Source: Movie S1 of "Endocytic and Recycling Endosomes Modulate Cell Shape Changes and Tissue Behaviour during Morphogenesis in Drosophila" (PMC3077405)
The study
The authors film dorsal closure, a late step of Drosophila embryo morphogenesis involving two epithelia, the amnioserosa (on the dorsal side) and the epidermis flanking it. They use dominant negative Rab5 and Rab11 to ask what endocytosis and recycling do in the cells of each tissue.

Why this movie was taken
It is the wild-type reference, with no dominant negative protein expressed, for comparison with the perturbed embryos. A living stage 13 embryo, mounted dorsal side to the glass, carries ubi-DE-CadherinGFP (white), expressed in all cells and used as a marker of apical cell membranes. Single panel, confocal; the methods give about 50 z-sections 1 µm apart every 2 min at 24°C. The last frame is stamped 270 min; the first has no time stamp. In the paper's figure, times count from the start of dorsal closure. Scale bar 50 µm. The black corners appear to lie outside the imaged field.

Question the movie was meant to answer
How do the outlines, sizes and shapes of amnioserosa cells, and the two tissues as a whole, behave over time in an unperturbed embryo?

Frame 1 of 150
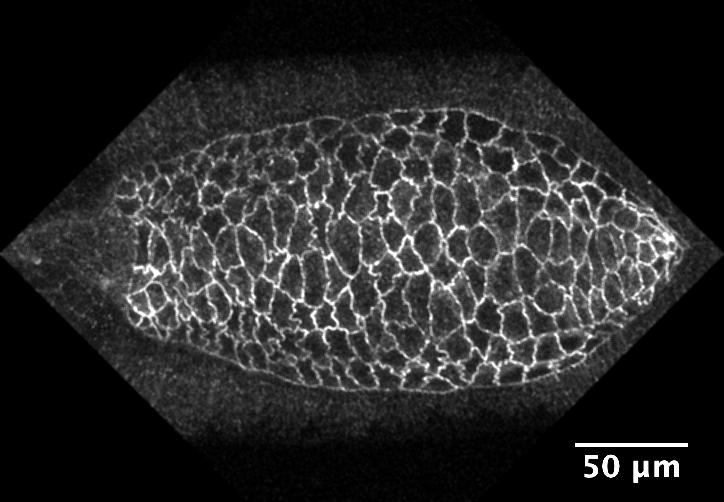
The amnioserosa, a thin sheet of large cells, covers the gap on the embryo's back that the flanking epidermis must close. Work in other embryos shows that its cells pulse through apical actomyosin contractions, then shrink progressively and drop inside. Meanwhile, an actin cable tightens the epidermal leading edge, and the two flanks zip together at the corners of the opening. Shrinking cells must also dispose of surplus apical membrane and junction. Rab5-dependent endocytosis and Rab11-dependent recycling could set that balance, and this unperturbed embryo provides the baseline.

Closure is at or near its start: the amnioserosa is still about 245 µm long and 125 µm across, with well over a hundred cells exposed. DE-CadherinGFP outlines continuous junctions, many of them wavy, so these contacts are longer than the straight distance between their vertices, probably because they are under little net tension. Broad cells with bulging outlines sit beside small, crumpled ones, as expected if neighbours pulse out of phase, though one frame cannot show pulsing. One end already tapers to a point packed with small cells, while the other remains blunt. A fairly smooth boundary marks the epidermal front along the flanks, but the epidermal cells are not resolved, so their shapes cannot be judged yet.

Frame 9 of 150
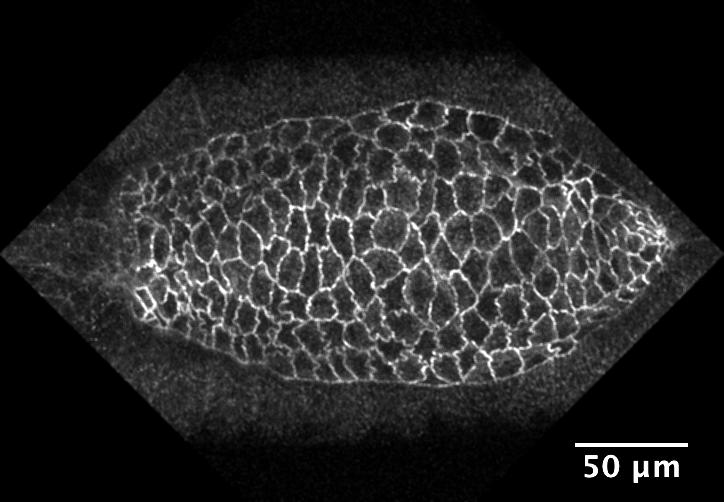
The amnioserosa cells are changing apical area back and forth without yet shrinking the sheet, which supports the earlier suggestion of out-of-phase pulsing. Between successive frames a typical central cell gains or loses about 15% of its apical area, yet the mean stays near 165 µm². Some neighbours change oppositely, but overall their changes are almost uncorrelated, so the cells pulse largely independently and their gains and losses cancel across the sheet. Actomyosin pulses probably drive this. In other stage 13 embryos the period is about 4 minutes (PMC3174941), so sampling about every 2 minutes cannot give a reliable period here.

DE-Cadherin contacts remain continuous as they bend and straighten, so the waviness is at least partly reversible slack in the junctions and need not mean that membrane has been removed. The sheet is still about 125 µm wide, and the epidermal front bulges around individual outer amnioserosa cells, suggesting its cable is not yet uniformly taut. The tapered end has retreated by about 6 µm and its small cells look more crowded, possibly early closure at that corner, though embryo drift could contribute.

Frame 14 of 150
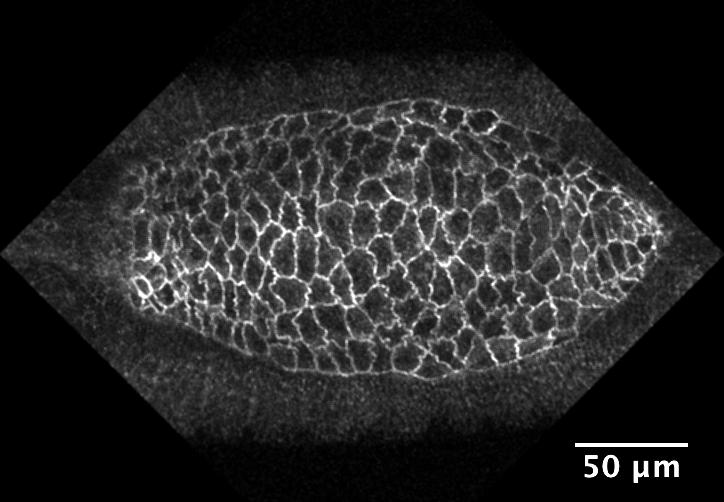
The amnioserosa cells are still pulsing, and this interval shows reversal within the same cells: those that shrink in one 2-minute step tend to expand in the next. In about 9 minutes, a pair of large central cells narrows, broadens again, then crumples, while cells beside them widen. Broad cells tend to have smoother outlines and contracted ones more jagged outlines, although the link is loose. The junctions evidently fold faster than they shorten, then unfold as the cell is stretched. A medial actomyosin network probably pulls the apex in, and neighbours and cortical elasticity help re-expand it. Trafficking need not remove membrane on each cycle, though this marker cannot exclude small amounts of endocytosis.

The flanks show no net closure. One epidermal front moves toward the midline by about 3 µm, but the opposite front moves away from it by about 2 µm, so the embryo is mostly rolling or drifting sideways and the sheet keeps nearly the same width, about 124 µm. The tapered end retreats a few micrometres more, the only shift here that could be early closure.

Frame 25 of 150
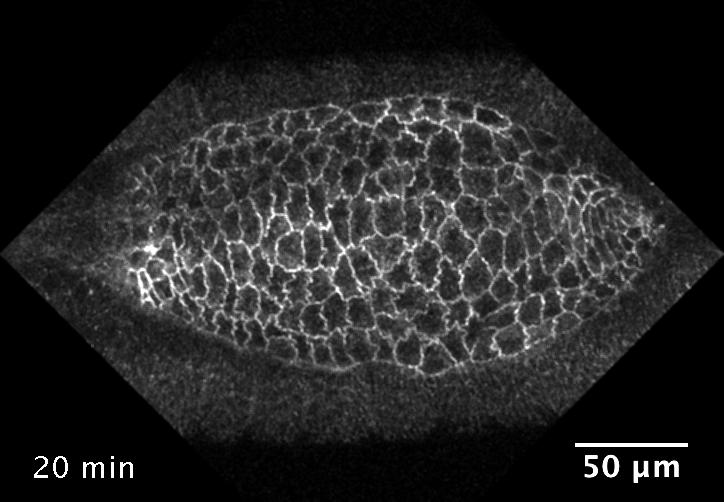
The amnioserosa cells are still pulsing, with little net contraction of the sheet. The clock now puts time zero just after the previous frame, so the retreat of the tapered end up to then came before the authors' start of closure. Twenty minutes into closure the sheet is still about 124 µm across at its widest, and mean central cell area is about 158 µm², so most of the area lost by contracting cells is regained by others.

Central cells switch between broad, smooth outlines and narrow, jagged ones within a few minutes. Their frame-to-frame reversals are the strongest so far, as expected for the period of about 4 minutes reported elsewhere. Many contacts remain strongly folded while DE-Cadherin stays continuous. Junction length evidently still exceeds what the apices need, so slack has not been removed on a large scale.

Change is clearest at the ends: the tapered end draws in by about another 5 µm with narrow cells lying side by side near it, and at the blunt end small cells with intense junctions crowd one corner. This could be early local contraction, although tissue curvature contributes. One flank dips between outer cells, suggesting that the epidermal cable still yields to local pulling.

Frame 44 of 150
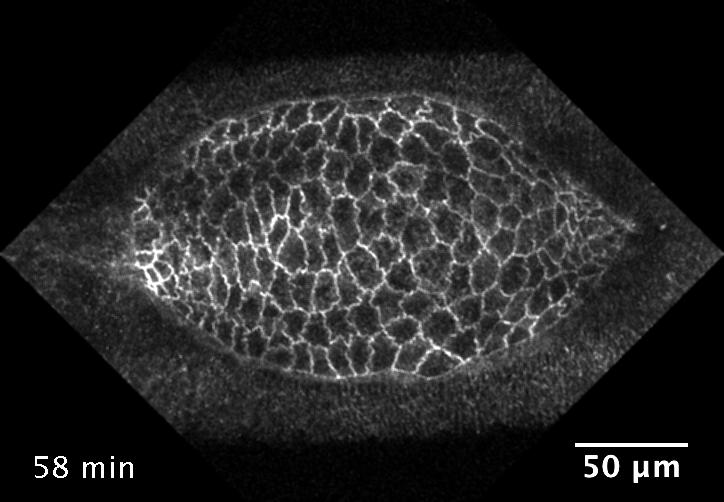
The amnioserosa becomes shorter and rounder: its ends draw together while it widens slightly, so closure has begun at one corner but not along the flanks. The tapered end draws in by about 10 µm while the blunt end barely moves, so drift alone cannot explain it. The widest part grows from about 124 to 128 µm, and the blunt half broadens by about 8 µm. The two epidermal fronts converge more sharply around the small cells at the tapered corner, consistent with early zipping, although local amnioserosa contraction could also pull it in.

Both flanks become smoother, and the earlier dip largely flattens. The epidermal cable is probably pulling more evenly, while outer amnioserosa cells line up along it.

Central cells still fluctuate, but on average they enlarge, from about 160 to 175 µm². Their junctions stay as folded as before until about 40 minutes, then begin to straighten. The vertices move about 7% apart while the contour also lengthens by about 5%, so the first straightening comes from stretching of the apices and need not involve junction loss. Some contacts remain folded. The area swings begin to weaken only in the last few frames.

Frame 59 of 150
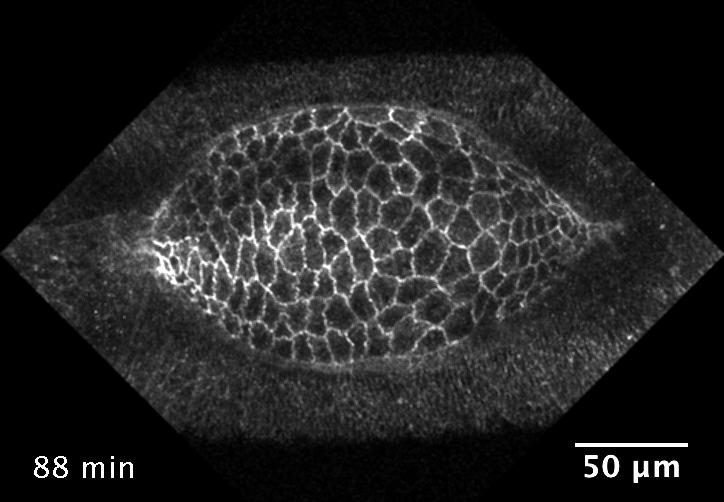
The opening now starts to narrow while one corner keeps drawing in. In 30 minutes the exposed amnioserosa shortens from about 221 to 195 µm, while its greatest width falls steadily from about 128 to 116 µm, roughly 0.4 µm/min. The tapered corner draws in farthest and leaves a bright DE-Cadherin line behind it, probably a young epidermal seam, which strengthens the case for zipping. The blunt end also becomes pointed as the flanks converge there, but no matching seam is evident.

Near the tapered corner, amnioserosa cells become narrow along the embryo's long axis and stack in rows, so local apical contraction may help bring the fronts together. Central cells shrink from about 175 to 157 µm², and their contacts now truly shorten: the contour falls by about 7% while the vertices move only about 5% closer, so the junctions straighten further. Junction removal, perhaps by endocytosis, fits this better than stretching. The pulses weaken at the same time, from about 17% area change per step before 50 minutes to about 10%. In other embryos, stretched junctions recruit myosin from the medial network and pulses stop (PMC6291457), so rising tension may link the two. Some jagged contacts persist, and the flanks form smooth arcs, consistent with a tauter epidermal cable.

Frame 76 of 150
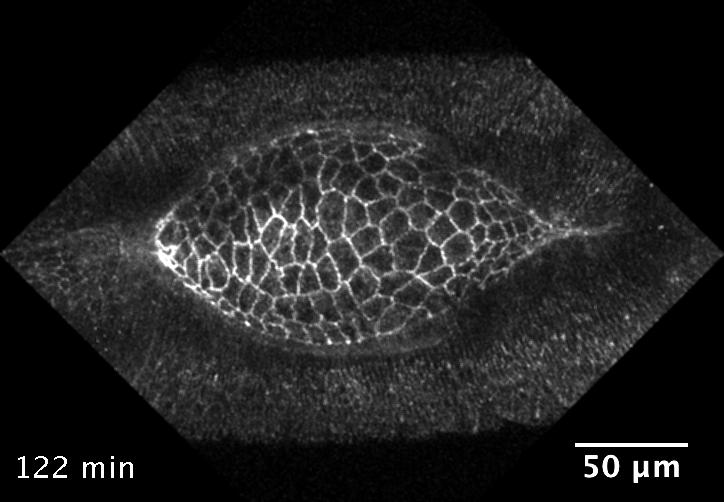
Closure has moved into faster, whole-sheet contraction. In 34 minutes the exposed amnioserosa narrows steadily from about 116 to 96 µm and shortens from about 195 to 175 µm, so the flanks are now advancing substantially as well as the ends. The tapered corner supplies most of the shortening and extends its DE-Cadherin-marked seam, as expected from zipping. The blunt corner moves only a few micrometres, so zipping is not yet evident there.

Central amnioserosa cells still widen and narrow, but most contacts are now straight and the cells polygonal. Contacts are therefore shortening as apices shrink, consistent with net junction removal, probably by endocytosis, under rising tension.

Outer cells flatten along one flank, and both fronts indent toward the tapered half, where some outer cells disappear from view. The epidermis may be covering them, or they may be dropping inside; local surface curvature could also hide them.

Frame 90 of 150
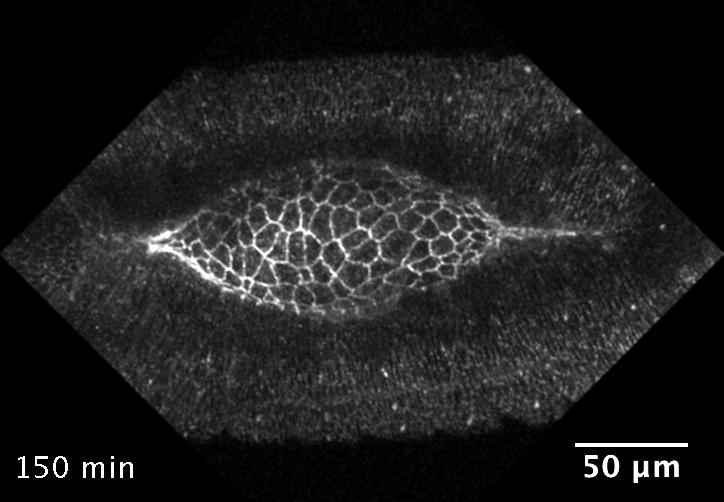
Closure is speeding up as the amnioserosa contracts and the flanks advance together. In 28 minutes the exposed sheet narrows from about 96 to 70 µm, nearly 1 µm/min compared with about 0.6 before, and shortens from about 175 to 150 µm. The tapered corner supplies almost all the shortening, retreating about 24 µm while its DE-Cadherin-marked seam lengthens, as expected from continued zipping. At the other corner the fronts squeeze into a narrow beak that hardly moves inward, so they are converging there without clear zipping yet.

Central amnioserosa cells still vary in width, but many become smaller while their contacts stay mostly straight. Net junction removal, probably by endocytosis, is therefore keeping pace with faster apical shrinkage. Near the beak, outer cells are compressed into thin profiles along one flank, their junctions crowding together. Cells along the opposite flank fade or become hard to trace; they may be sinking or being covered, but curvature and viewing depth could also explain this.

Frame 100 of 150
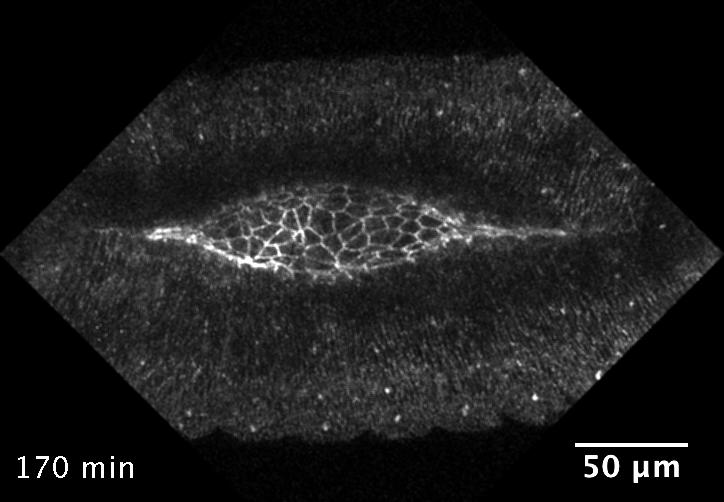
Closure accelerates again, and both corners now appear to zip. In 20 minutes the exposed amnioserosa narrows from about 70 to 41 µm, roughly 1.4 µm/min, and shortens from about 150 to 119 µm. The beak finally contributes: its fronts run together as two close DE-Cadherin lines and its opening recedes by about 17 µm, mostly in the last 10 minutes. The earlier convergence there was probably preparing the fronts to meet. The other corner keeps extending its seam.

Central cells mostly shrink across the embryo, toward the closing flanks, and their contacts stay fairly straight, so junctions are still shortening, probably through endocytosis. A few central cells collapse into a small, crumpled cluster, perhaps ingressing. Near the beak, outer cells along one flank crowd until their junctions merge. This concentrates DE-Cadherin signal, though overlap in projection could do so without added protein. The fine transverse striation in the epidermis fits stretching toward the midline, but individual cells remain unclear.

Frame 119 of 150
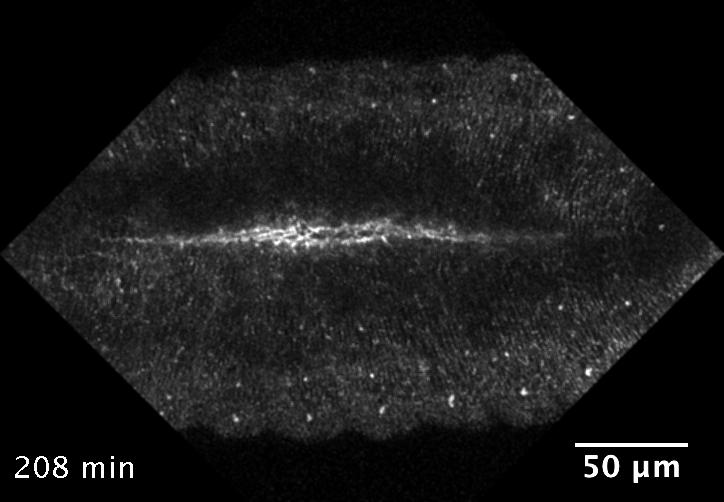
The epidermal flanks have almost met, and the amnioserosa has nearly disappeared from the surface. In 38 minutes the opening narrows from about 41 to roughly 8 µm, leaving a dense DE-Cadherin band with only slit-like cell outlines. Narrowing slows from 1.4 to just under 1 µm/min, so the earlier acceleration did not persist. The corners keep converging, so zipping probably accounts for more of the remaining closure.

Amnioserosa cells stay polygonal with fairly straight contacts until about 190 minutes, then flatten between the fronts and crumple. Junction removal may finally lag behind apical shrinkage, although overlap of buckled or internalising cells in projection could look the same. The crumpled central cluster I suspected of ingressing remained visible at first, so contraction without early ingression is likelier.

Short DE-Cadherin spikes point into the epidermis, probably marking junctions between leading-edge cells. The seam's older end grows fainter, perhaps as epidermal contacts mature and amnioserosa sinks beneath them.

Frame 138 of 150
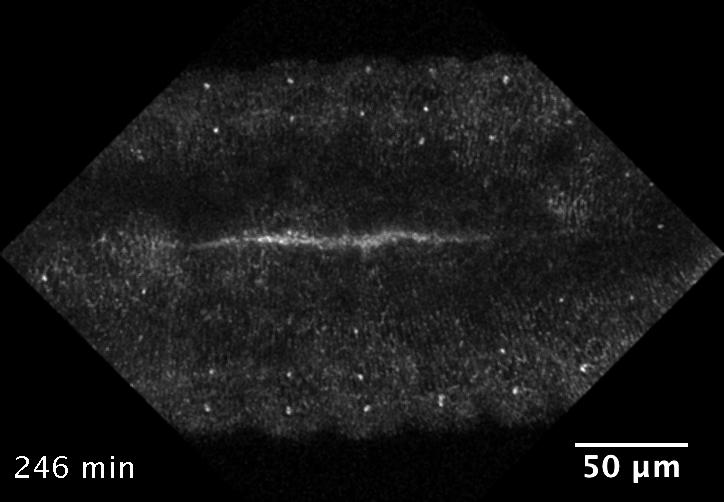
The last amnioserosa cells are leaving the surface and the epidermal flanks are joining into one dorsal seam. In 38 minutes the DE-Cadherin band thins from about 8 to 5 µm, roughly 0.1 µm/min, far slower than before. Slit-like outlines persist until about 220 minutes, then paired lines merge unevenly into one blurred, dimmer line by about 246. The amnioserosa has probably been pushed inside, taking its crowded junctions with it, though endocytosis could also dim the signal; bleaching contributes little, because the epidermis keeps almost all its brightness.

The brightest stretch stays about 130 µm long while it thins along its length, so I gave corner zipping too much weight for this last phase. Beyond both ends the older seam fades, and at one end fine epidermal texture lies across the midline, suggesting a continuous epithelium.

Segmentally repeated DE-Cadherin spots shift toward that end by 15–19 µm near it but hardly at all at the other, and those nearest it also move 5–8 µm toward the midline. The epidermis therefore lengthens by about 5–8% overall and more near that end. It is probably the anterior end: in a sister embryo mounted alike, posterior spiracles form at the other, more crowded end. Head involution could then be drawing the tissue along.

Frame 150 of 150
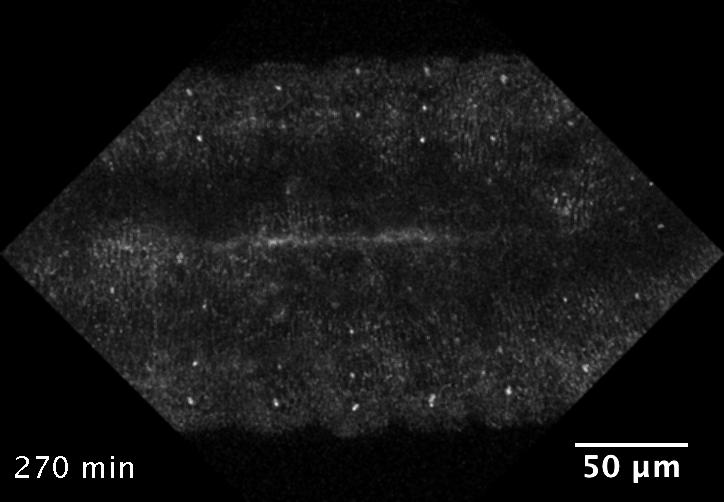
The epidermis is now remodelling as a closed sheet, while the last trace of the closure front is lost. Over 24 minutes the DE-Cadherin seam dims progressively, shortens from about 130 to 110 µm and separates into two brighter stretches. Segmental spots and epidermal texture stay comparatively bright, so bleaching alone is an unlikely cause. Amnioserosa junctions have probably sunk out of view or been dismantled, while contacts between the two flanks mature; this marker cannot separate these. Fine transverse striations now reach the midline, fitting epidermal cells still elongated across the embryo.

Segmental spots nearest the probable anterior end move about 8 µm toward it, while those at the other end move 0–3 µm the opposite way, so the epidermis lengthens by another 4–5%, more slowly in total than in the previous interval. Near the first end, spots on both flanks also move about 3 µm toward the midline. Drift cannot explain either opposing movement, which suggests that the joined tissue narrows as it lengthens, although a change in body curvature could contribute. Head involution remains a likely pull.

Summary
Dorsal closure couples a contracting amnioserosa to two epidermal flanks that advance and join. From about 28 minutes before the authors' time zero until 20 min, amnioserosa cells pulse largely independently while their DE-Cadherin junctions fold and unfold, and the sheet stays about 124 µm wide. By 58 min one end has drawn in, the sheet has rounded up to about 128 µm, the flanks are smooth and junctions have begun to straighten. Narrowing starts just after 60 min and speeds up from about 0.4 µm/min to 0.6 (88–122 min) and 1.4 (150–170), as cells become small and mostly straight-sided. One corner leaves a seam by 88 min; the other follows clearly only by 170. The opening is about 8 µm wide at 208 min, the fronts merge into one line by about 246, and the seam fades by 270.

Known mechanisms that fit are amnioserosa actomyosin contraction, an epidermal actin cable and zipping, with endocytosis probably removing surplus junction. Force, myosin and trafficking were not visible here.

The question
The movie answers clearly for the amnioserosa and both tissues' overall shape, but only partly for epidermal cells. Amnioserosa outlines stay wavy and variable until about 40 min (frames 1–35), become straighter and polygonal (frames 44–76), then shrink, mostly across the embryo (frames 90–100), and finally crumple or flatten into slits (frame 119). Mean central cell area holds near 160 µm², rises to about 175 by 50–60 min, then falls to about 100 by 150. Two-minute sampling cannot give a reliable period for pulses that take about 4 minutes in other embryos (PMC3174941). The amnioserosa goes from a broad ellipse to a pointed eye to a line, while the flanks meet by frame 138. Epidermal texture suggests elongation toward the midline; individual outlines are unresolved here, but the paper's companion unperturbed movie shows such thin, elongated cells. It also shows wavy amnioserosa junctions becoming straight, though one or two embryos give little measure of normal variation.

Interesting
Junctions straighten in two steps. From about 40 to 60 min the apices enlarge and stretch their contacts, so slack falls without junction loss. Only afterwards, as the sheet narrows, do contours shorten, keeping pace with the apices. In other embryos Rab5 block leaves shrinking junctions ruffled (PMC6291457), so endocytosis is a likely cause of that second step. I am confident of the order, less of the cause. Laser cuts and acute endocytosis block at each step would test it.

Pulses weaken as junctions straighten: the typical area change per 2 minutes falls from about 17% before 50 min to about 9% after 84. Stretch moves myosin from the medial network to junctions and stops pulses in other embryos (PMC6291457), which could explain this. Faster imaging with labelled myosin would test it.

The two corners zip out of step. The early one is probably posterior, judging by a sister embryo mounted alike. The asymmetry is clear here, but local mechanics or tissue geometry could cause it; cutting each corner in embryos of known orientation would help.

After closure, epidermal DE-Cadherin spots spread along the body, by 5–8% in 38 minutes and 4–5% in the next 24, while converging on the midline near the probable anterior end. I am confident of the spread, less sure that the tissue itself stretches, since curvature may contribute. Tracking epidermal cells in 3D, with and without head involution, would help.

